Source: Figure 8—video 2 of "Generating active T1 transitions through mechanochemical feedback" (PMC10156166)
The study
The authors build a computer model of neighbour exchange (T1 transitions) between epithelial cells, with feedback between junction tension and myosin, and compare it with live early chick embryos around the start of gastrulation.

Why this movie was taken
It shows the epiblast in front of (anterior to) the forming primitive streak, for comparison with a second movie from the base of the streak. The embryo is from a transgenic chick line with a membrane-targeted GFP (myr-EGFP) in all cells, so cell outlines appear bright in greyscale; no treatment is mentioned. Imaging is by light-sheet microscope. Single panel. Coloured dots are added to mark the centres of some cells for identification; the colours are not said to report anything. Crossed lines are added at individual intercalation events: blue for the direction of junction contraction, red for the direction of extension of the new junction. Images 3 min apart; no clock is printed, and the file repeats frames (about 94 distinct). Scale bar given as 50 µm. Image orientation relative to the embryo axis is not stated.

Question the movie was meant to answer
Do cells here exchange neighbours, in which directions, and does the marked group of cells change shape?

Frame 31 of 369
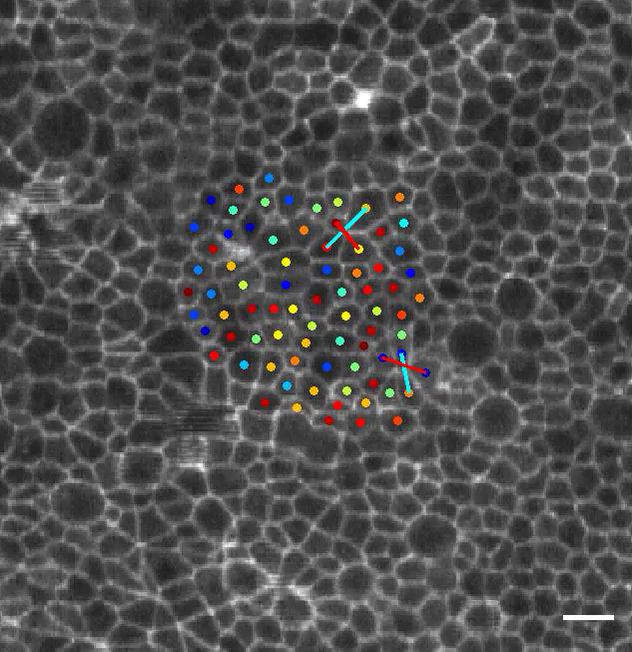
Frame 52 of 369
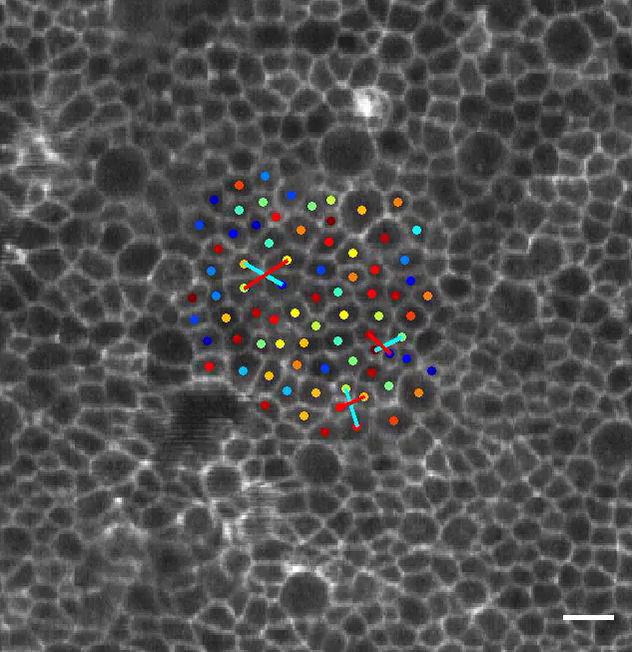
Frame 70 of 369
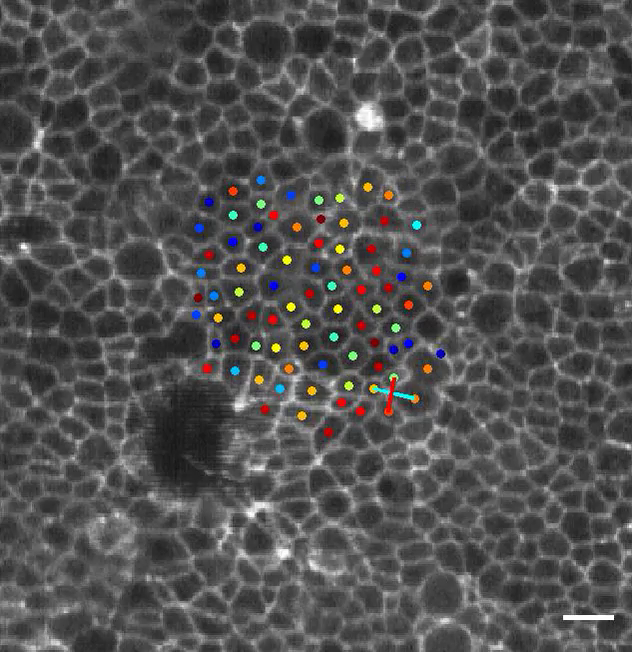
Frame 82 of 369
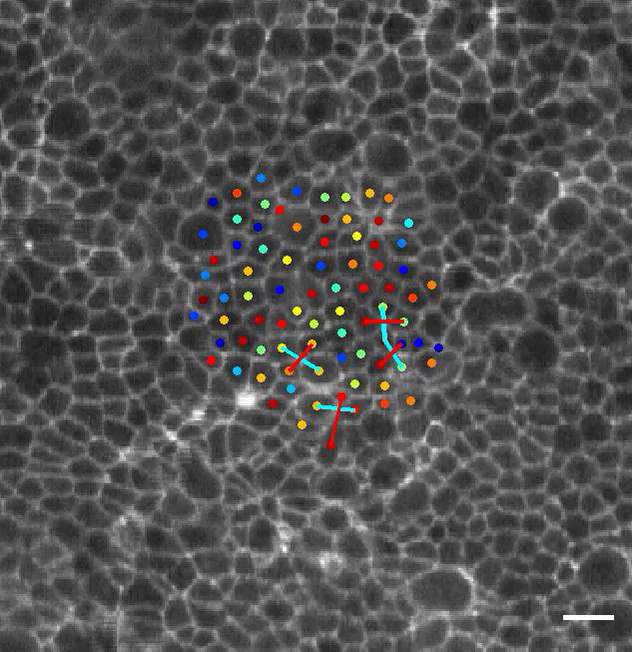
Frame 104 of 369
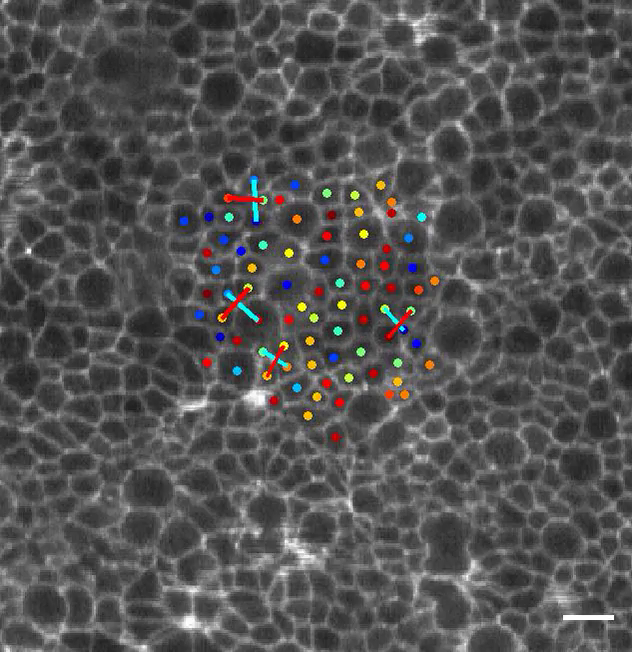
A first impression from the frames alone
The preferred T1 axis may rotate during the movie, so a pooled 'no direction' result could hide two successive opposite leans. Seen: in sampled frames 52–115, many contraction lines lie near the axis along which the group later lengthens, or along one diagonal from it. In frames 267–323 many lean toward the opposite diagonal and closer to the axis along which the group shortens (for example most of those in frames 271 and 281), although frame 310 shows the earlier diagonal. The notes record an early lean (alignment about 0.34) that faded, then nine of 13 and five of ten events in one diagonal sector late in the movie, yet pooled alignment is only about 0.07. Inference: early exchanges may have opposed the tissue's convergence and later ones assisted it, which would fit an outline that stays round to about 155 min and then elongates. The background compares regions, not times, so a slow reorientation as the streak approaches would be new. This is read by eye from sampled frames.

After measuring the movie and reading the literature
Neighbour swaps change diagonal, only marginally beyond chance
In one marked patch of one early chick embryo, ahead of the forming streak, cell neighbour exchanges lean weakly to one diagonal early and to the other late, but the change is only marginally more than chance and the early exchanges did not, on average, oppose the patch's sideways stretch.

The claim needs a second anterior embryo, and there is none. Several tests in this one also came out against it: fixed 45-min bins and movie halves show no change in exchange axis. What follows concerns one patch.

Epithelial cells exchange neighbours when one junction shrinks and another grows at right angles. The first reader suspected that the shrinking direction reverses, so early exchanges oppose and late ones assist the tissue's narrowing.

I recovered the drawn events and tracked the dots. Pairs joined by contraction lines approach and pairs joined by extension lines separate, so the colours are right. Pooled, 197 events have almost no axis (S=0.05). Split in time, contraction lines fall on one diagonal in 38 of 51 early events, 55 of 105 middle events and 17 of 41 late events. The eye was right about two leans. Early versus late gives p=0.001-0.014, but those windows came from this movie. A scan over all window pairs gives p=0.02-0.03, 0.002 after thinning neighbours, and 0.117 after dropping possible repeat marks. I call it marginal. At the streak base the same method finds a strong axis (S=0.48) and no significant change.

The oppose-then-assist reading fails. The patch finally stretches along 4 degrees; 33 of 51 early events assist this, 52 of 105 middle and 23 of 41 late. Mean projections are +0.16, +0.04 and +0.14. Positive assistance is not established either: the early count is 27 of 51 on a 0-degree axis, and all three intervals touch or include zero. Twelve of 72 sliding windows are negative, all starting at 90-126 min. Any opposition is thus weak and in the middle. The two leans are near mirror images about the shortening axis. Surrounding tissue stretches at 171, 2 and 7 degrees, so the large-scale flow does not show the swap; field rotation is too small.

Likeliest is near-random exchange with a faint bias and a wandering oblique part (about 55%). A real local change of tension (about 35%) was not testable, since no myosin or tension is imaged.

The paper prints the pooled anterior rose and strain curves; its only angle-against-time plot among the figures I opened is simulated. A review from the same laboratory says anterior cells first rearrange randomly and later must contribute to flow. Only the time split is new. Separately, 39 persistent cells elongate from aspect ratio 1.15 to 1.64, which sits badly with "absence of tissue deformation".

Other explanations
1. A real switch of local shear or tension axis, about 35%. For: scan p=0.02-0.03; nominal patch stretch axis at 0-84 min is 24 deg beside a T1 extension axis of 33 deg. Against: that strain is only 0.027 (axis 90% CI about -60 to +46 deg) and measured on the same cells; late patch stretch is at 2 deg, not near the late T1 extension axis of 157 deg; the surround stretches at 171, 2 and 7 deg, drifting about 16 deg in the opposite sense. Tension untested.
2. Early opposed, late assisted, under 5%. Early mean is +0.16 (patch axis) and +0.03+/-0.10 (surround axis); late +0.14 and +0.12+/-0.10. Middle-period negatives do not fit it either.
3. Rotation of tissue or frame, under 3%: cumulative patch rotation at most about 4 deg; surround at most 1.4 deg per period.
4. Annotation artefact as sole cause, about 5%: 21 same-axis near-repeats and 10 reversals at one spot; removing candidates leaves early-late p=0.023 but scan p=0.117.

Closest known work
Nearest: PMC10156166 (source, opened): same movie, pooled anterior T1 rose and strain curves. Left as new: only the time split of these 197 events, marginal and in one patch.
PMC7511600 (opened): review saying anterior epiblast cells initially rearrange in random directions but ultimately need to contribute to macroscopic flows. Same idea of a change with time; no windowed axes and no diagonal swap.
PMC10699781 (opened): contracting axis of strain rate as a proxy for intercalation at HH1 and HH3, embryo-wide; not single anterior events.
PMC7033729 (opened): junction tension by region; passages read give no T1 axis by time.
PMC11756375 (opened): in Drosophila germband, single interfaces rotate toward vertical and switch to contracting. Interface-level rotation toward a fixed axis, not a change of the group's T1 axis.

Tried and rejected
Two PIV runs failed and a third returned nothing because I averaged over image width instead of colour; the corrected run recovers a synthetic strain of +0.010/-0.015. PIV surround and patch strain agree only moderately (r=0.59 for xx-yy, 0.14 for xy), so neither settles a small oblique shear. Rejected: frame rotation; concentration on one side (left half 139 to 78 deg, right half 107 to 38 deg). My earlier wording that exchange strain is never negative was wrong for shorter windows and is withdrawn. Unresolved: the paper says deformation is absent, yet 39 persistent cells go from aspect ratio 1.15 to 1.64 and patch strain reaches +0.19/-0.255 in 255 min.

